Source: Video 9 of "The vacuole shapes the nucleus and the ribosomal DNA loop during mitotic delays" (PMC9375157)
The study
The authors treat Saccharomyces cerevisiae with nocodazole (Nz), a drug that depolymerises microtubules and arrests cells before anaphase (mid-M), and use fluorescent markers to follow the shape of the nucleus and the organisation of the rDNA, a repeated array on the right arm of chromosome XII.

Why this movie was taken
Most of the images are of cells already arrested; this one follows live cells from an asynchronous culture, immobilised on coverglass and filmed right after Nz addition. Columns, left to right: bright field; Hta2-mCherry (red, histone H2A, chromatin); TetR-YFP (green, free in the nucleoplasm, and also binding a tetO array near the right-arm telomere of chromosome XII, which can appear as a spot); merge. The strain also carries Net1-CFP, an rDNA marker, but it was not recorded, to avoid light damage. Each frame is a projection of four confocal superresolution planes, every 5 min from 0 to 180 min (clock printed). Scale bar 3 µm.

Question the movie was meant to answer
Do the shapes of the nucleoplasm and the chromatin change in a cell after Nz is added, and if so when and how?

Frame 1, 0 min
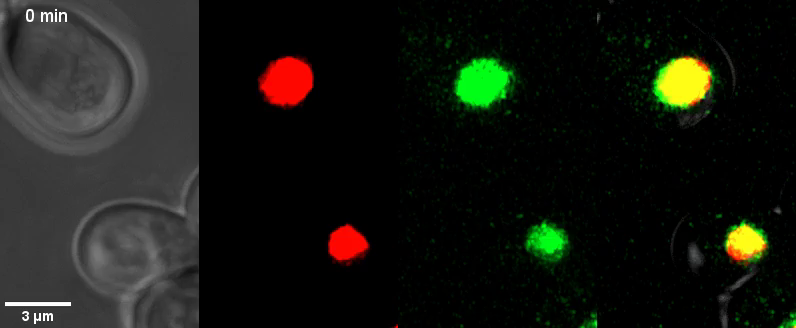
The budding yeast nucleus keeps its envelope intact through mitosis, so microtubules from the spindle pole bodies work inside a closed compartment. They attach to the centromeres, and the nuclear envelope must grow and change shape around the spindle as the chromosomes separate. The rDNA on chromosome XII's right arm forms the nucleolus, normally a crescent against the envelope opposite the spindle pole. Nocodazole removes the microtubules; unattached kinetochores then keep the spindle checkpoint active, and a cell reaching mitosis stops before anaphase, although in other work envelope growth continues during such arrests (reviewed in PMC10298490). Comparing Hta2 (chromatin) with free TetR (nucleoplasm) tests whether the two change shape together during the arrest.

At drug addition, both nuclei are compact and nearly round, about 2.8 µm across in the large oval cell and 2.1 µm in its smaller neighbour, as expected before any extended arrest. Chromatin fills almost the whole nucleoplasm, since Hta2 and TetR largely coincide; their slight mismatch at the edges could be chromatin-poor nucleolar space or nuclear movement between channels. No tetO spot stands out from the bright TetR pool. Neither cell shows a clear bud, but cropping and touching neighbours leave their cycle stages uncertain; they are probably in interphase.

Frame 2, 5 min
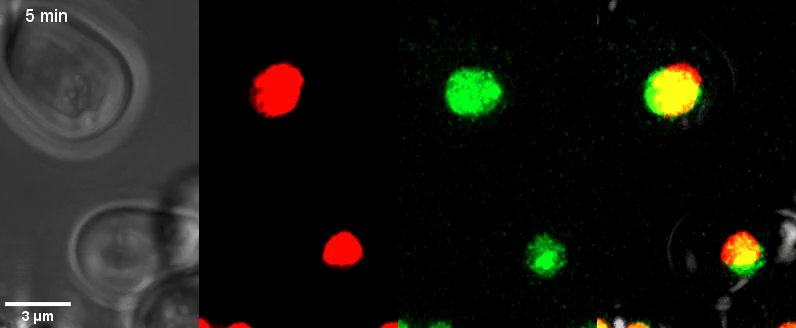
Neither nucleus has begun a shape change after five minutes in nocodazole: both stay compact, near their starting sizes, with no lobe or extension. This fits the biology, because even if microtubules are lost quickly, an arrest-dependent change must wait until a cell reaches mitosis and is held there.

Both nuclei have shifted by about half a micrometre, partly through drift of the field, so this says little about lost microtubule anchoring. Chromatin and nucleoplasm still largely overlap, but the two nuclei differ in how they mismatch. In the larger one TetR extends beyond Hta2 on the same side as at drug addition, which would fit a chromatin-poor nucleolar crescent that has stayed in place. In the smaller one the offset has changed sides, which favours nuclear movement between channels, although rotation could also contribute.

TetR is dimmer and patchier in the large nucleus, probably from bleaching or focus. The smaller nucleus has a brighter TetR patch that may be the tetO-marked chromosome XII end, but one frame cannot settle it.

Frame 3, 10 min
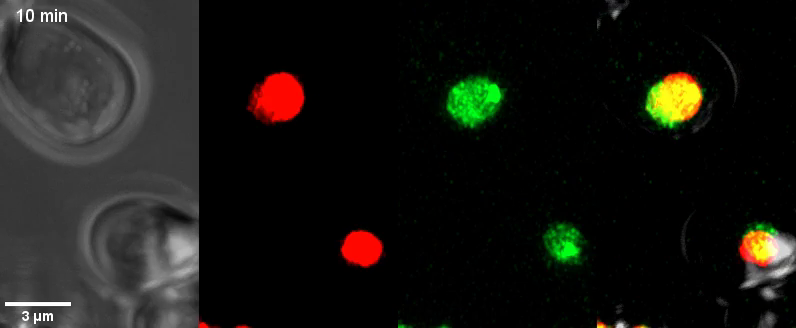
Ten minutes into nocodazole, both nuclei are still compact and rounded, with no extension of nucleoplasm or chromatin, so any arrest-linked remodelling has yet to begin. The smaller nucleus moved about a micrometre, but its whole cell shifted too while the larger cell barely drifted, so the cell is probably loosely held; this is not evidence of nuclear migration.

In the smaller nucleus, TetR now protrudes on the opposite side from before, again favouring movement between channels. The larger nucleus differs: for a third frame TetR extends on the same side, and Hta2 itself fades there, much as it did faintly at 5 min. A thinning within one channel cannot come from misregistration between channels, so a chromatin-poor nucleolar sector becomes more likely, though without Net1 or separate planes an uneven focus remains possible.

The smaller nucleus keeps its brighter TetR patch, modestly strengthening the case for the tetO-marked chromosome XII end; a similar patch now appears at the larger nucleus's edge.

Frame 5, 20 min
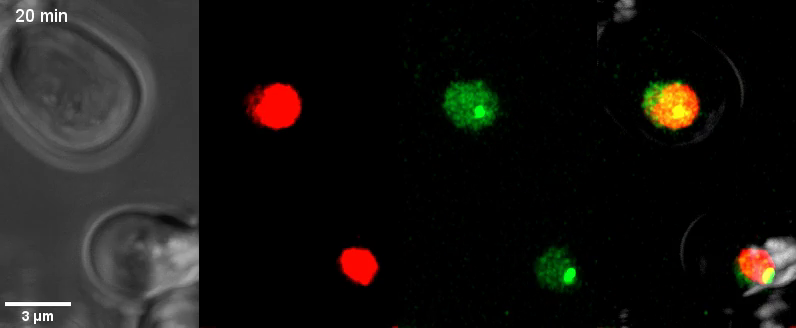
Neither nucleus has started to remodel by 20 minutes: both keep their size and compact outline in Hta2 and TetR, so neither cell shows sign yet of a prolonged mitotic arrest. The smaller nucleus's chromatin looks more angular, but this is within frame-to-frame variation.

The chromosome XII end is now clear. The TetR patches noted earlier have sharpened into one compact spot per nucleus, partly because the free pool has dimmed, probably through bleaching or focus. A single spot fits either an unreplicated arm or sister arms still held together by cohesin. In the larger nucleus the spot moves inward from the edge; in the smaller one it moves outward to the edge. Interphase telomeres often sit at the envelope, but this projection cannot separate chromatin motion from nuclear rotation.

In the larger nucleus, Hta2 again thins on the same side where TetR extends, less clearly at 15 min, modestly supporting a nucleolar sector.

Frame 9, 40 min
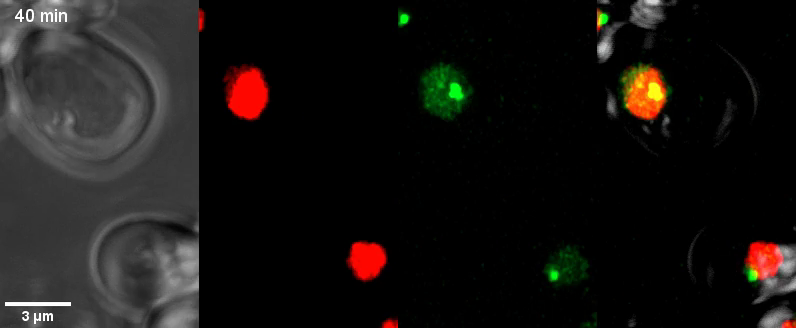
The nucleoplasm and bulk chromatin still show no sustained extension by 40 minutes, so neither cell yet shows arrest-linked remodelling. The larger nucleus keeps a sector thin in Hta2 but filled with TetR through 35 minutes, then less prominent at 40. This persistence strengthens the case for a nucleolar crescent over uneven focus, though without Net1 it stays an inference.

That sector and the tetO spot do not turn together. The sector swings by about 60° between 25 and 30 minutes while the spot stays put; the spot then moves by a similar angle by 35 minutes and returns by 40, while the sector hardly moves. The chromosome XII end therefore seems to roam on its own rather than being carried by a rigidly rotating nucleus. By 40 minutes the nucleus lies closer to one end of its cell, having moved against the cell's own drift. Lost microtubule anchoring might permit this, but so might organelle crowding.

In the smaller nucleus the chromosome XII end changes position along the edge. It briefly resolves into two close spots at 35 minutes, then one again; the larger nucleus's spot is broadened into two lobes, about 0.45 µm apart, at 40. These could be replicated sisters held close by cohesin, or one locus moving between planes, so replication remains unproven.

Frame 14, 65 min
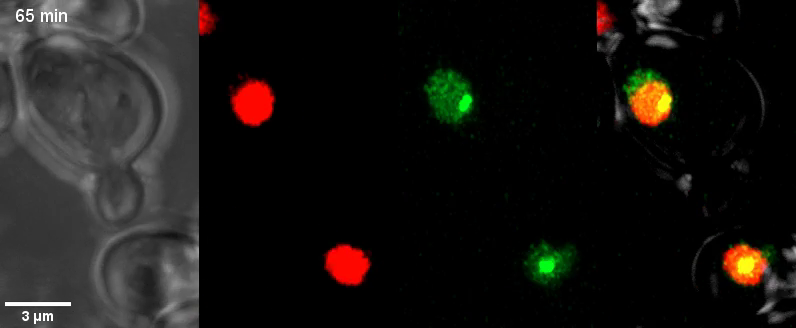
The larger cell has committed to division: a slight bulge at 45 minutes becomes a small bud by 50 and is about 2.4 µm wide and 3 µm long by 65. It was therefore still unbudded, probably in G1, when nocodazole arrived. Budding can proceed because polarised growth relies on actin, not microtubules. DNA replication normally starts around bud emergence, so the cell is probably in S phase and the mitotic block still lies ahead.

The tetO spot is again elongated or double at 45, 50 and 65 minutes. Since it already looked so before the bud appeared, a mobile chromosome XII end caught at different places in successive planes is a likelier reading than separated sisters, and the spot cannot date replication.

The nucleus stays in the mother, far from the bud, but it is too early to blame lost microtubules. From 55 minutes a TetR-filled, Hta2-poor cap persists, mostly facing away from the bud, and looks more distinct than before. This is probably the nucleolar side turning into view or enlarging; the nucleoplasm has neither elongated nor grown in projected area.

The smaller nucleus stays compact, its tetO spot moving from edge to centre in projection.

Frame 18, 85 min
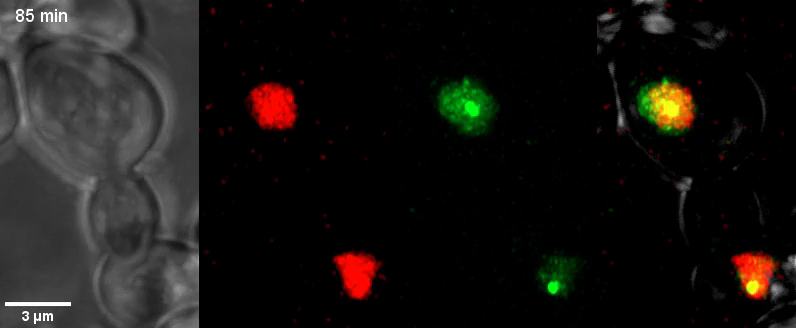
The larger cell keeps growing its bud without bringing its nucleus to the neck. The bud expands steadily to about 3.4 by 4.5 µm, while the nucleus moves about a micrometre toward it and stays in the mother, its near edge still some 2.6 µm from the neck. In untreated yeast, microtubules reaching the bud usually draw the nucleus to the neck by this bud size, so lost microtubules now become a plausible cause. The cell is probably finishing S phase or nearing the mid-M block, but its single tetO spot cannot tell us which.

Its nucleoplasm has not grown or elongated: it measures about 3.1 by 2.6 µm, with a projected area near 6 µm², as in earlier frames. The TetR-filled, Hta2-poor margin shifts around the nucleus, perhaps by rotation, although the tetO spot does not keep a fixed angle to it. Hta2's new graininess accompanies dimming and background noise, so it does not show condensation.

In the smaller nucleus, chromatin becomes angular, then wedge-shaped at 85 minutes, with the tetO spot near the narrow end. The bud now presses on or overlaps this cell, so deformation or tilting could explain this as well as early remodelling.

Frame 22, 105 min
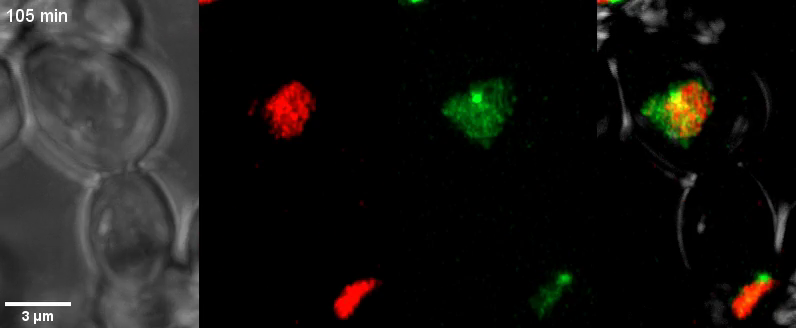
The larger cell's nucleus is now remodelling: its nucleoplasm spreads while its chromatin does not. From 90 minutes TetR forms a tapering, Hta2-poor lobe that lasts through 105 minutes and points away from the bud neck. The nucleoplasm reaches about 4 µm in length and its projected area rises from 6 to nearly 8 µm², while bulk Hta2 stays near 2.7 by 2.2 µm. Persistence over several frames argues against channel mismatch. The envelope is probably expanding beside the nucleolus, though without Net1 the lobe's rDNA content is unknown.

The bud is now almost 6 µm long, yet no chromatin has entered it, consistent with the cell approaching or entering the mid-M block. The tetO spot splits into a touching pair about 0.6 µm apart at 90 minutes, then looks single or elongated. Replicated sisters held by cohesin are expected at this stage, but similar pairs appeared before the bud, so a mobile chromosome XII end caught twice remains possible; nothing suggests anaphase separation.

In the smaller nucleus, the 85-minute wedge relaxes, so it was not sustained remodelling. By 105 minutes Hta2 and TetR narrow together into a rod of about 2.8 by 1.1 µm, with the chromosome XII end at one tip. Its projected area falls as it does so, and the growing bud still crowds this cell, so squeezing or tilting remains likely.

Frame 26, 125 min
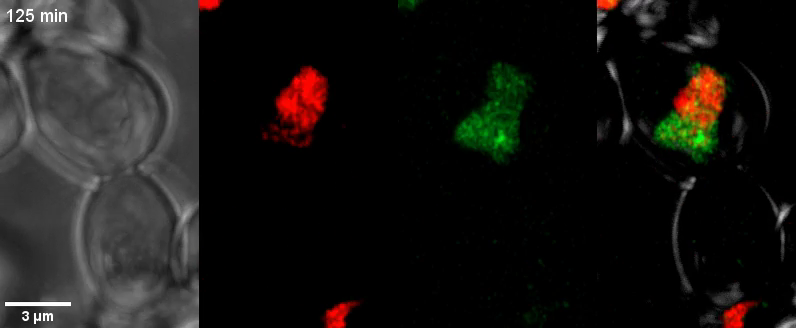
The larger nucleus has remodelled further, into two connected compartments: a chromatin-rich body and a broad, Hta2-poor lobe. By 115 minutes Hta2 is gathered on one side while TetR spreads into the lobe. By 125 the nucleoplasm is about 5.5 µm long with a waist, its projected area has grown from about 8 to nearly 12 µm², and bulk Hta2 reaches a little over 3 µm. The gap at 120 comes with dimmed signal and is not fission, since TetR is continuous again afterward.

The envelope is probably still adding membrane while mitosis is blocked, and an organelle such as the vacuole might indent the waist. Sparse Hta2 inside the lobe could be rDNA chromatin. The single tetO spot sits near the junction, then in the lobe, compatible with chromosome XII's arm running there and with sister cohesion.

The lobe now comes within about a micrometre of the bud neck, so its earlier direction was not fixed. Bulk chromatin lies on the far side, and none enters the bud, so this is not anaphase.

The smaller nucleus keeps its rod shape through 115 minutes, then is mostly out of view, probably pushed by the bud.

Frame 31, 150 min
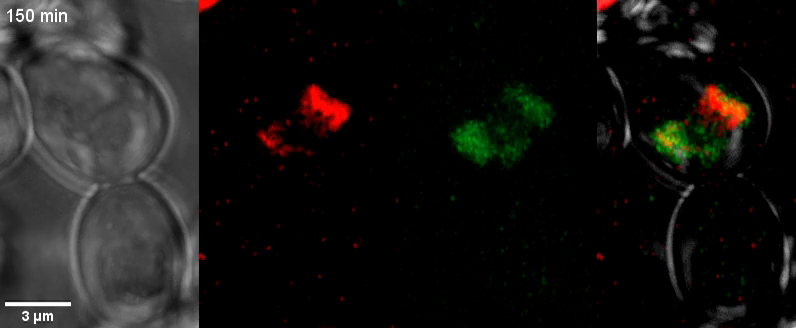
The larger nucleus is bending around a rounded, TetR-poor space within the mother, with a chromatin-rich end and an Hta2-poor end on either side of it. At 135–140 minutes the nucleoplasm forms an arc open on one flank, and bright field shows a rounded outline in that gap at 140. By 145–150 that flank has largely filled with weak TetR, and a new notch begins on the opposite side; the rounded outline now lies over the dim middle of the nucleus. This fits a thin sheet of nucleoplasm lying against or around a round organelle, probably the vacuole. In a companion recording with Vph1 marking the vacuolar membrane, vacuoles sit against the hollow side of an arrested nucleus, but no vacuolar marker confirms it here.

The bulk chromatin recedes from the lobe and sometimes flattens against the far end, while sparse Hta2 forms an irregular strand through the lobe, clearest at 145 minutes. By 150 it is mainly a patch at the lobe's tip. This fits rDNA stretched out of the main mass on chromosome XII, but Net1 is needed to identify it.

The two Hta2 masses are unequal, both stay in the mother, and TetR still links them faintly, as it did before becoming more continuous at 145; neither anaphase nor fission is indicated. The tetO spot, beside the notch at 130, is then lost, so sister cohesion cannot be followed.

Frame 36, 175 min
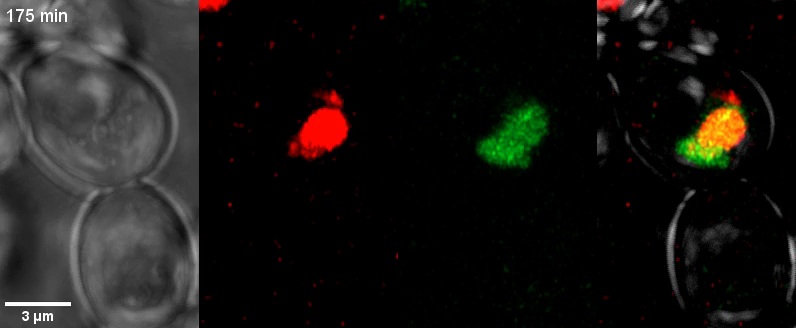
The larger nucleus stays a single compartment, first an arc, then partly ring-like, then compact again. At 155–160 minutes TetR runs continuously from the chromatin-rich end into the lobe along the side nearest the bud neck, confirming that the two Hta2 masses share one nucleoplasm and are not fission products. The arc now opens on the side opposite to the one that was open at 140. Bulk Hta2 lies flattened along one arm, with sparse, strand-like Hta2 in the other.

At 165 minutes weaker TetR links the two arms on both sides of a small dim centre, and by 170 the space is mostly filled. Together with the change of open side, this fits a ring or cup of nucleoplasm around an organelle, seen from changing angles, at least as well as a simple bent rod; other work describes vacuole-filled toroidal nuclei in this arrest (PMC10298490). A weaker Hta2 strand at 170 borders the formerly open side from the main mass to the lobe, compatible with an rDNA loop, though still unproven without Net1. By 175 bulk Hta2 is a compact oval, about 3.1 by 2.2 µm, beside a shorter Hta2-poor lobe.

This could be the structure tilting or folding as the vacuole shifts, or real lobe retraction; the projection cannot separate them, and Hta2's brightening could reflect overlap or focus as well as compaction. Chromatin still does not enter the bud, so there is no sign of anaphase.

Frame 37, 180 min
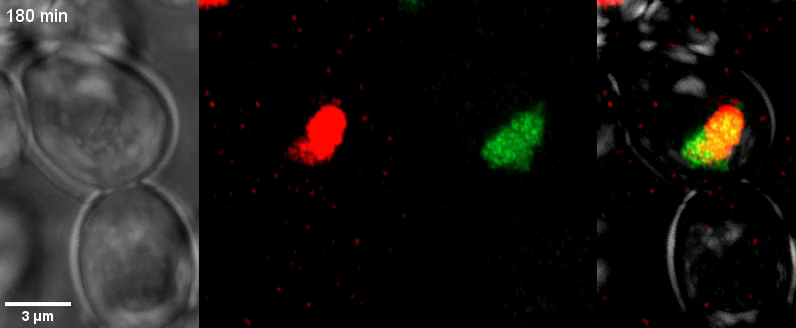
The larger cell ends the movie still blocked before anaphase, with one undivided nucleus in the mother and no chromatin in its large bud. The nucleus keeps the more compact outline seen at 175 minutes: TetR forms a wedge roughly 4.5 µm long, its projected area now about 9 µm², and bulk Hta2 becomes an oval, about 3.5 by 2 µm, on one side of it. A second compact frame makes a momentary tilt less likely, but a lasting turn or folding of the nucleus could still mimic lobe retraction.

The Hta2-poor lobe remains, wider than a thin rim and holding weak, grainy Hta2 rather than a clear strand. This could be rDNA folded back or seen end-on, but it is unproven without Net1. The Hta2 tuft opposite the lobe has almost vanished; it lay partly outside TetR, so nuclear movement between channels may have produced it. No tetO spot is resolved.

Overall, nucleoplasm and chromatin shapes diverged only after budding, from about 90 minutes, then kept changing while division stalled.

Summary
Budding yeast keeps its nuclear envelope closed in mitosis. Nocodazole removes the spindle microtubules, so the checkpoint should hold chromosomes before anaphase while, in other work, the envelope keeps expanding (PMC10298490). In the larger cell, Hta2 and TetR marked a compact, nearly round nucleus from 0 to 85 minutes, its projected nucleoplasm steady near 6 µm², with a small Hta2-poor sector that is probably nucleolar. The cell was unbudded at drug addition and budded at 45–50 minutes, since budding relies on actin. Its nucleus did not reach the neck as the bud grew.

From 90 minutes TetR filled a growing Hta2-poor lobe. By 125 minutes the nucleoplasm was about 5.5 µm long and waisted, its projected area nearly doubled to about 12 µm², with bulk chromatin on one side and sparse Hta2 in the lobe. At about 135–160 minutes it looked like an arc, open first on one side and then on the opposite one, was partly ring-like at 165, and more compact by 175–180. No chromatin entered the bud, consistent with mid-M arrest. The smaller nucleus changed shape while crowded by that bud, then was mostly lost from view, so it is uninformative.

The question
Yes, in the one cell that can be followed, both shapes change, but differently. The nucleoplasm goes from round (0, 20 minutes) to lobed (90–105), two-lobed (125) and arc-shaped or ring-like (135–165), then to a shorter wedge (175–180). Bulk chromatin elongates, flattens and rounds again on one side, while weak Hta2 occupies the lobe. The change begins about 90 minutes after Nz and 40 minutes after budding, so it follows cell-cycle progress, probably arrest, rather than drug contact.

The movie answers partly: clearly on whether and when for this cell, less so on how. It has one informative cell, no untreated control, no arrest marker, no Net1, and projections that confuse tilting with retraction. The tetO spot looked double both before and after budding, so it does not date replication.

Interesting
1. The nucleus surrounds a TetR-poor space that matches a rounded bright-field outline at 140 minutes, and the arc's open side switches between 140 and 155. A ring or cup of nucleoplasm around the vacuole would explain both. A companion recording shows Vph1-marked vacuoles against the hollow side of an arrested nucleus. Confidence is moderate; a vacuolar membrane marker with TetR in full z-stacks, and mutants with altered vacuole size, would test it.

2. Sparse Hta2 crosses the lobe as a strand (clearest at 145 minutes), and the tetO spot lies in the lobe at 125. Chromosome XII's right arm, including rDNA, may extend through it; in a companion recording, Net1 lies along a similar faint Hta2 tail in another cell. Confidence is moderate; brief low-dose Net1 imaging, with tetO arrays on either side of the rDNA, would test it here.

3. The nucleus becomes compact again while division stays blocked (170–180 minutes), its projected area falling by about a third. The lobe may retract reversibly, or the nucleus may fold or turn. Confidence in true retraction is low; volume and surface measurements with a nuclear envelope marker in many arrested cells would separate these, with a spindle pole marker to report rotation.

